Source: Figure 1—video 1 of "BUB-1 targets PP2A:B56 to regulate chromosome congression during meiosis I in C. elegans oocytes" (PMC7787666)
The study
The authors dissect fertilised oocytes from C. elegans worms, film them live on a spinning-disk confocal microscope, and test what PP2A and its subunits do in female meiosis I. At this stage six pairs of homologous chromosomes (bivalents) are captured by a spindle that has no centrosomes.

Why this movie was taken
It compares an untreated oocyte with one depleted by RNAi of LET-92, the only PP2A catalytic subunit in the worm. Top row: wild type. Bottom row: let-92(RNAi). Left: GFP::tubulin (microtubules), in grey. Middle: mCherry::histone (chromosomes), in grey. Right: merge, tubulin green and histone magenta. Images are maximum-intensity projections; the first frame also prints the intensity scaling, image size and filtering (despeckled). The printed clock runs from -270 to 270 s relative to metaphase I, which the authors define as the frame before chromosome separation is detected. Scale bar 10 µm.

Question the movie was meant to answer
Do microtubules and chromosomes behave differently during meiosis I when LET-92 is depleted, and if so, how?

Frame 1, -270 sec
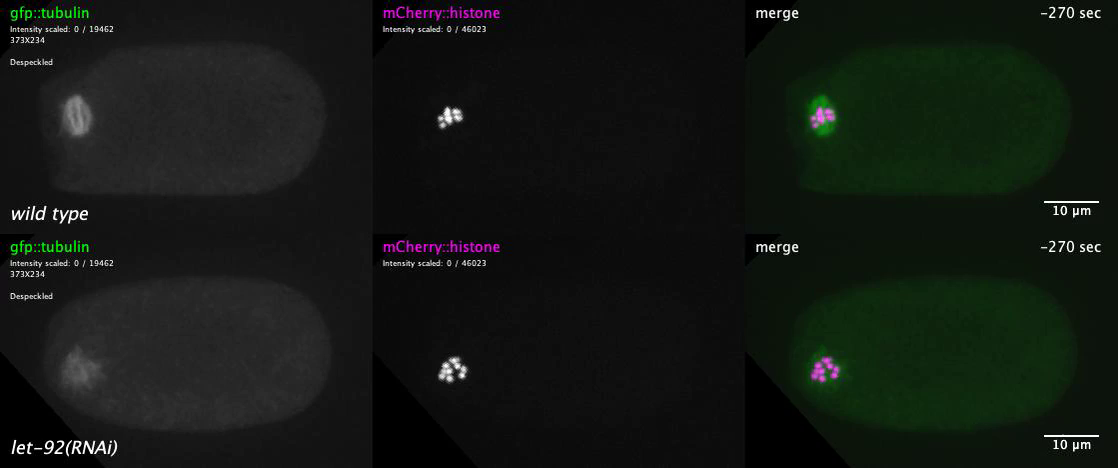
A fertilised *C. elegans* oocyte must halve its chromosome set by segregating six bivalents and discarding one half in a polar body, so the spindle works close to the cortex at one end of the cell. With no centrosomes, microtubules assemble around the chromosomes, and motors and crosslinkers sort them into two poles. In other work, the normal spindle then shortens and rotates end-on to the cortex before homologues separate, as microtubules fill the space between them. Kinases drive much of this, and phosphatases such as PP2A counteract them. Depleting LET-92, the catalytic subunit, tests which steps need that opposing activity.

At -270 s, the wild-type oocyte already has a compact, oval spindle. GFP::tubulin shows dense bundles running along its long axis, roughly parallel to the nearby cortex, and the bivalents cluster in its middle, not yet in a tidy plate. The LET-92-depleted oocyte also gathers microtubules around its chromosomes, but as a faint, frayed mesh without clear poles. Its chromosomes are spread as separate bodies; the more than six spots are probably lobes of bivalents, rather than separated homologues. Microtubules therefore still accumulate there, but their organisation is already impaired; one frame cannot distinguish delayed assembly from failure.

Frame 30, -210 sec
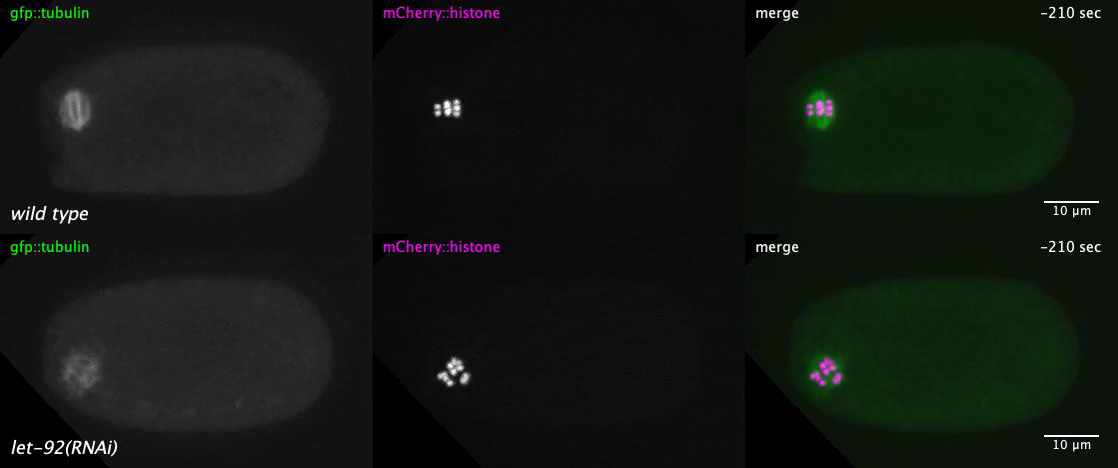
The wild-type oocyte is bringing its chromosomes into line: its bivalents move from an uneven cluster into a short row across the middle of the spindle. Most are visibly two-lobed along the spindle axis, as expected if the homologues now face opposite poles. GFP::tubulin bundles run alongside them, leaving darker channels where chromosomes sit. In other work, worm oocytes rely largely on such lateral contacts, with chromosome-bound motors helping to position bivalents [PMC4481507]. The spindle keeps its length of about 7.5 µm and its cortex-parallel orientation, so shortening and rotation have not clearly begun.

The LET-92-depleted oocyte's chromosomes also move, but only exchange one scattered arrangement for another. Their paired lobes point in different directions, supporting intact bivalents without a shared axis. Microtubules go from a frayed patch to a patchy mesh around the chromosomes, still without poles or parallel bundles. Microtubule assembly thus persists without sorting. Probably, unopposed kinase activity disrupts bundling or chromosome attachment; the movie cannot say which fails first.

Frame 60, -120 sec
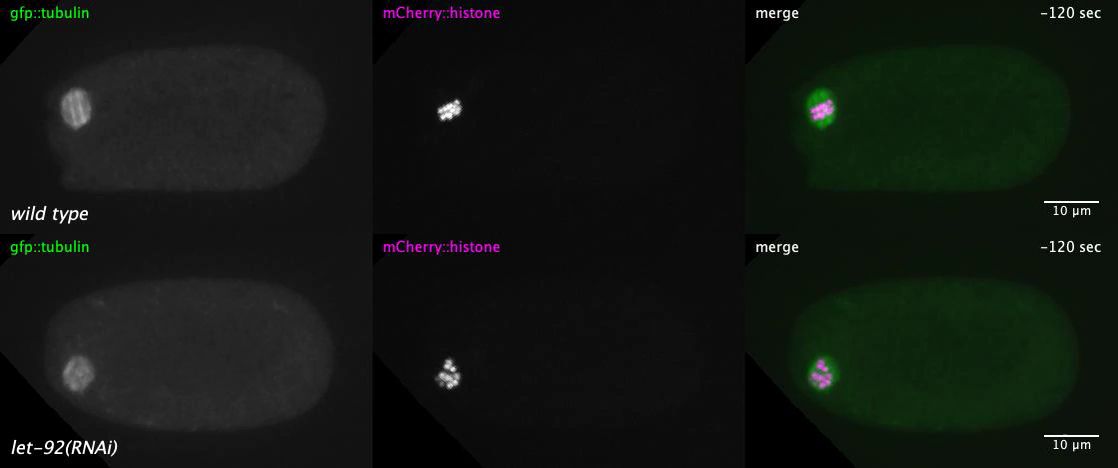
The wild-type oocyte is refining its metaphase plate: the bivalents stagger out of line, then draw together into a tight double row across the spindle by -120 s. This jostling suggests that opposing forces on each bivalent are still being balanced, probably through the lateral microtubule bundles that persist alongside them. Spindle and plate tilt slightly together, but without clear shortening or end-on rotation, so this could be only a wobble.

In the LET-92-depleted oocyte, the frayed microtubule mesh draws in over the same 90 s into a denser, rounder ball. Its total GFP::tubulin signal also rises by about a quarter, so microtubules are probably still being added while crosslinkers or inward-pulling motors gather them; this argues against a complete loss of bundling. What is missing is a common axis: no two poles emerge, and the bivalents shuffle from a scattered group through an open arc to a wedge-shaped cluster without forming a plate. PP2A thus seems needed to organise microtubules and orient chromosomes, rather than simply to gather microtubules around them.

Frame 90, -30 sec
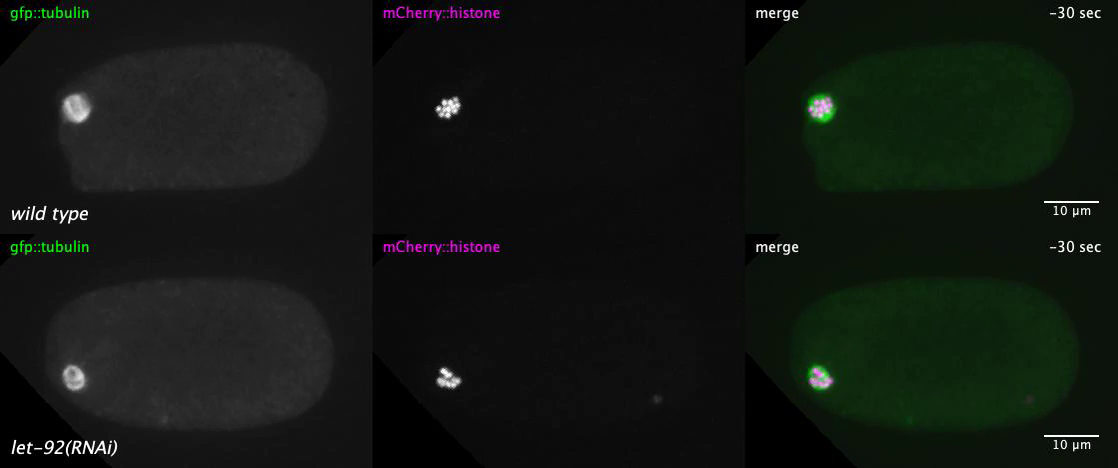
The wild-type spindle is now shortening in preparation for anaphase: its oval body contracts to a nearly round one, and GFP::tubulin brightens as microtubules pack into less space. The plate levels again at -60 s, so its earlier tilt was a wobble. By -30 s its double row has opened into a rounded rosette, probably because the spindle is turning and the plate is seen obliquely. The homologues have not visibly separated. In other work, this shortening follows activation of the anaphase-promoting complex.

The LET-92-depleted oocyte compacts its microtubules too, into a small, bright shell around a dimmer interior. One bivalent protrudes from the mass at -90 s, then is back in the cluster by -60 s, so the microtubules probably still hold or pull on it. Inward contraction therefore survives PP2A loss, but still without clear poles or a plate. This could be cell-cycle-timed shortening or simple collapse without outward-pushing bundles. A faint histone spot at the opposite end is probably sperm DNA entering the imaged volume.

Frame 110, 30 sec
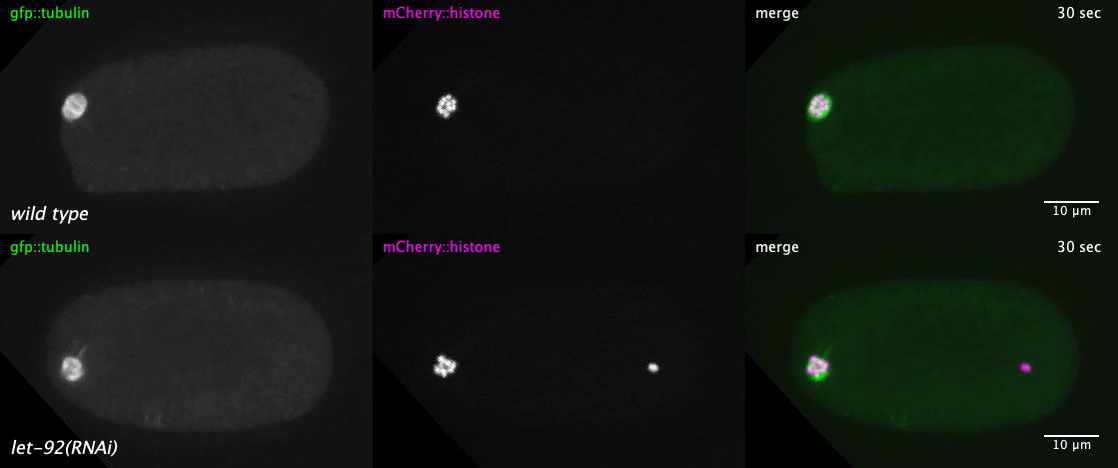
The wild-type oocyte rotates its spindle as it passes from metaphase into anaphase I. Its microtubule bundles, nearly parallel to the cortex before, swing by about 20° between -30 and 30 s, turning one pole toward the cell surface, where a polar body could take one set. In other work, dynein drives this rotation [PMC8963883]; the motor is not labelled here. The printed clock places detected separation just after 0 s, when separase should cut the cohesin holding homologues together. Two departing sets are not yet resolvable: the bivalents keep their rosette, tightening into a ring around a central body by 30 s, probably because the turning axis also tilts toward the viewer. The spindle stays short and dense, and GFP::tubulin still outlines channels around the chromosomes.

The LET-92-depleted oocyte's wedge of chromosomes rounds into a lumpy cluster without dividing. Its microtubule shell becomes less hollow, and one thin fibre, a faint stub at 0 s, projects into the cytoplasm by 30 s, while microtubules also gather near the cortex far from the chromosomes. Microtubules therefore still grow but are not focused into a pole. Cell-cycle timing alone has not given this cluster a segregation axis. The distant histone spot sharpens and drifts several micrometres, probably sperm DNA carried by cytoplasmic flow.

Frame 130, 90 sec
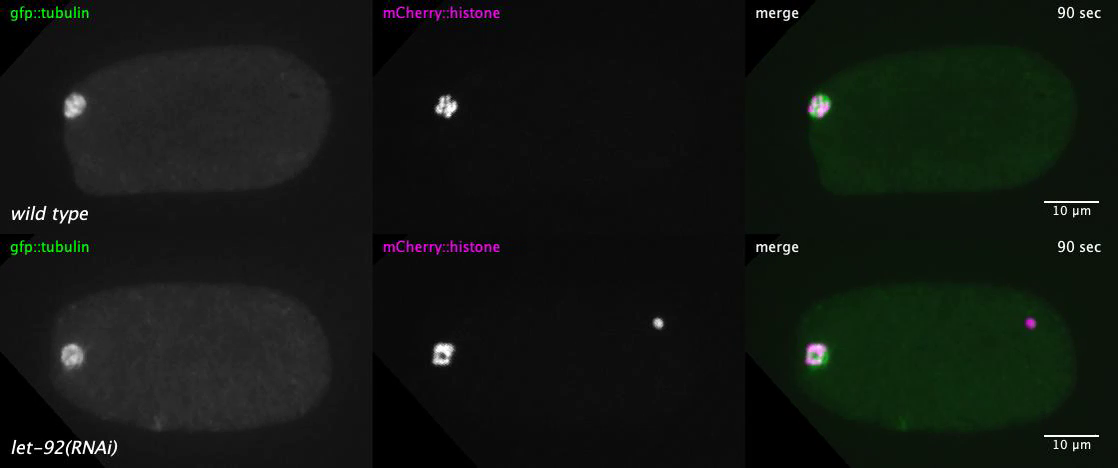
The wild-type oocyte is carrying its homologues apart in early anaphase, and two sets begin to show. The ring around a central body loosens by 60 s into an irregular, lobed cluster; by 90 s a slanting, dimmer line runs through it, with a compact bar on the inner side and a lobed group nearer the cortex, though the two still overlap in projection. This line lies across the microtubule bundles, as expected if homologues part along the rotated spindle axis. The spindle keeps that oblique orientation, stays beside the cortex and becomes smaller and patchier, losing about a fifth of its GFP::tubulin signal, so microtubules are probably being disassembled as well as rearranged.

The LET-92-depleted oocyte rearranges its chromosomes without dividing them: the lumpy cluster becomes a squarish, closed ring with a dark centre by 90 s. Its microtubule shell loses only about a tenth of its signal, so it lacks the wild-type spindle's marked loss. The thin fibre is gone at 60 s, with only a faint stub at 90 s, so that outgrowth was transient rather than an emerging pole. The ring may reflect sideways repulsion or chromosomes lining a rounded microtubule mass; it is not evidence of homologue separation. The probable sperm DNA travels about 8 µm, fastest before 60 s, while the chromosome mass shifts about 2 µm the same way, supporting cytoplasmic flow.

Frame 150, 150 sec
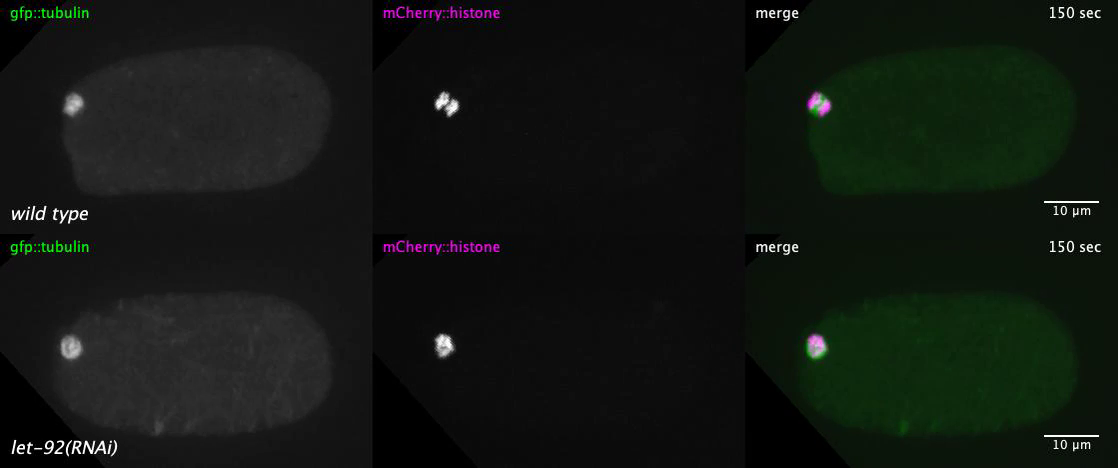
The wild-type oocyte has now clearly separated its homologues: the lobed cluster divides into two slanting groups by 120 s and two masses with a distinct gap by 150 s, their centres about 2 µm apart and one set nearer the cortex. This supports the earlier inference that overlap in projection hid the separation. GFP::tubulin shrinks to a compact patch spanning the gap between the sets. In other work, laser-cutting these central microtubules stops segregation, implying that they push [PMC5684144], whereas another study favours motors moving chromosomes along lateral bundles [PMC4481507]; position alone cannot decide here.

The LET-92-depleted oocyte instead closes its chromosome ring, mostly by 120 s, into one small, lumpy mass inside a rounded microtubule shell. The ring was therefore a transient arrangement, and without poles or a shared axis the contraction yields no segregation. Tubulin streaks become clearer in the cytoplasm and near the cortex, so microtubules can still assemble elsewhere, though a shifted focal depth could contribute. The probable sperm DNA vanishes by 150 s, most likely drifting out of the imaged volume.

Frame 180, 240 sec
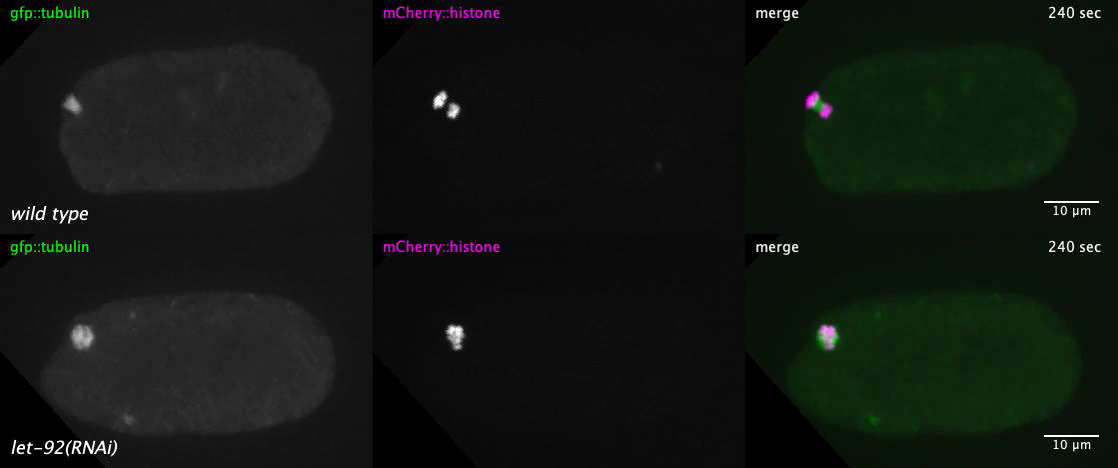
The wild-type oocyte carries its two homologue sets farther apart: their spacing grows from about 2 to 3 µm, mostly by 180 s, before the axis tilts. GFP::tubulin becomes a compact block almost entirely between the sets, leaving their outer faces nearly bare, then tapers by 240 s. This fits pushing from the central microtubules and leaves little sign of poles outside the sets to pull from; tapering may reflect bundling or disassembly. The outer set lies at the cortex, but no polar body has visibly pinched off. A faint distant histone spot is probably sperm DNA.

The LET-92-depleted oocyte still lacks productive segregation. A lobe protrudes from its chromosome mass at 180 s, a gap opens at 210 s, and the parts rejoin by 240 s, so forces inside the persistent microtubule ball shift chromosomes without a sustained axis. That end of the cell bulges outward beside the mass, which shifts about 2–3 µm but stays 3–4 µm from the nearest cell edge; it therefore probably moves with the deforming cortex rather than coming loose from it. Tubulin streaks in the cell interior fade after 180 s, but spots and short streaks persist near the cortex, so assembly away from the chromosomes continues.

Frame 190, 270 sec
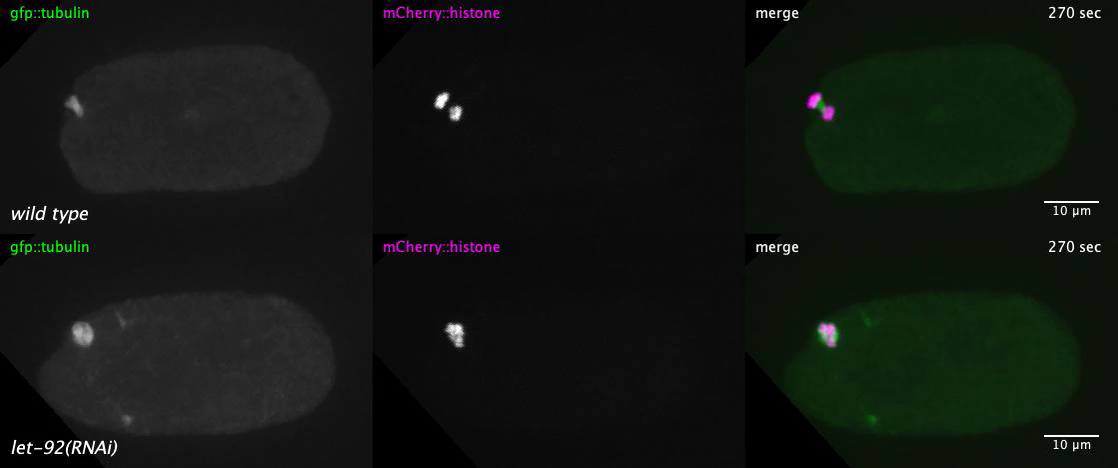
The wild-type oocyte is now in late anaphase: its homologue sets have nearly stopped separating, moving only from about 3.2 to 3.5 µm apart, while the microtubules between them narrow into a thin waist. This continues the earlier tapering and probably reflects bundling into a central spindle, though loss of microtubules would look similar. An ingressing polar-body ring could also squeeze it, but no ring is labelled and no polar body has pinched off. The probable sperm DNA is again lost from view.

The LET-92-depleted oocyte keeps one lumpy chromosome mass inside its microtubule ball, with no poles or segregation axis even 270 s after its clock zero. A small branched tubulin fibre appears near the cortex, where only a spot lay before, and another cortical focus persists and brightens, so microtubule assembly away from the chromosomes is still active. Over the movie, PP2A loss thus spares microtubule assembly and compaction, but not bipolar organisation, chromosome alignment or segregation; which fails first remains unresolved.

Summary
Worm oocytes sort microtubules into two poles without centrosomes, align six bivalents, then separate homologues. PP2A counteracts kinases during this process. The wild-type oocyte has an oval, cortex-parallel spindle at -270 s and a tight, double-rowed plate by -120 s. Its spindle shortens from about 7 to 5 µm by -30 s, and its microtubule bundles then swing so that they lie about 45° from their -60 s direction by 90 s. Its chromosomes form a rosette that persists at 30 s, probably because the division axis also tilts toward the viewer. Two homologue sets begin to show at 90 s, are clearly parted by 150 s and lie 3–3.5 µm apart by 240–270 s. Microtubules concentrate between them and narrow to a waist, consistent with central pushing, which the movie does not prove. No polar body visibly pinches off.

The LET-92-depleted oocyte begins with a frayed microtubule mesh around scattered bivalents. The mesh gains tubulin and condenses into a ball by -120 s, while the chromosomes pass through a wedge and a ring (90 s) into a lump (150 s). A gap at 210 s closes by 240 s, and one mass remains at 270 s.

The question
Yes: both behave differently. Without LET-92, microtubules gather and compact but form no clear poles or parallel bundles (-270 and -120 s), and chromosomes neither form a plate (-120 s) nor segregate (150 and 270 s). The defect appears before anaphase, so failed segregation probably follows from it, although a separate anaphase defect is possible.

The movie answers clearly for these two oocytes, but only partly overall. It shows one cell per condition, cannot tell whether assembly or attachment fails first, and does not show whether cohesin was cut. Zero is defined by separation, which the depleted oocyte never sustains, so exact timing comparisons are weak. Companion movies of other oocytes help: the pole protein ASPM-1 forms several scattered foci instead of two caps before metaphase, and securin disappears from the depleted oocyte as it does from wild type, so persistent securin is an unlikely cause of failed segregation.

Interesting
1. The depleted oocyte assembles microtubules away from its chromosomes: a cortical focus from about -90 s, more streaks at 120–180 s, and foci and a branched fibre at 270 s. The wild-type oocyte shows fewer and fainter patches. PP2A may restrict assembly to the spindle. Moderately sure, as focal depth contributes. Test: count EBP-2 comets in full volumes across many oocytes, then deplete γ-tubulin as well.

2. Its microtubules contract into a ball without two poles, at about the time the wild-type spindle shortens, so compaction may be separable from pole formation. Fairly sure of the contraction, unsure of the cause. Test: co-deplete dynein or inhibit the anaphase-promoting complex, asking whether contraction persists, with a cell-cycle reporter for timing.

3. Its chromosome–microtubule mass shifts about 6 µm along the cell end between 30 and 270 s, while the wild-type spindle stays nearly in place. It remains 3–4 µm from the nearest cell edge from 90 s on, so it probably slides along or moves with the cortex rather than detaching; cytoplasmic flow or cell deformation could carry it. Low confidence. Test: track yolk granules and a cortical marker alongside the mass, and reduce flow by depleting kinesin-1.

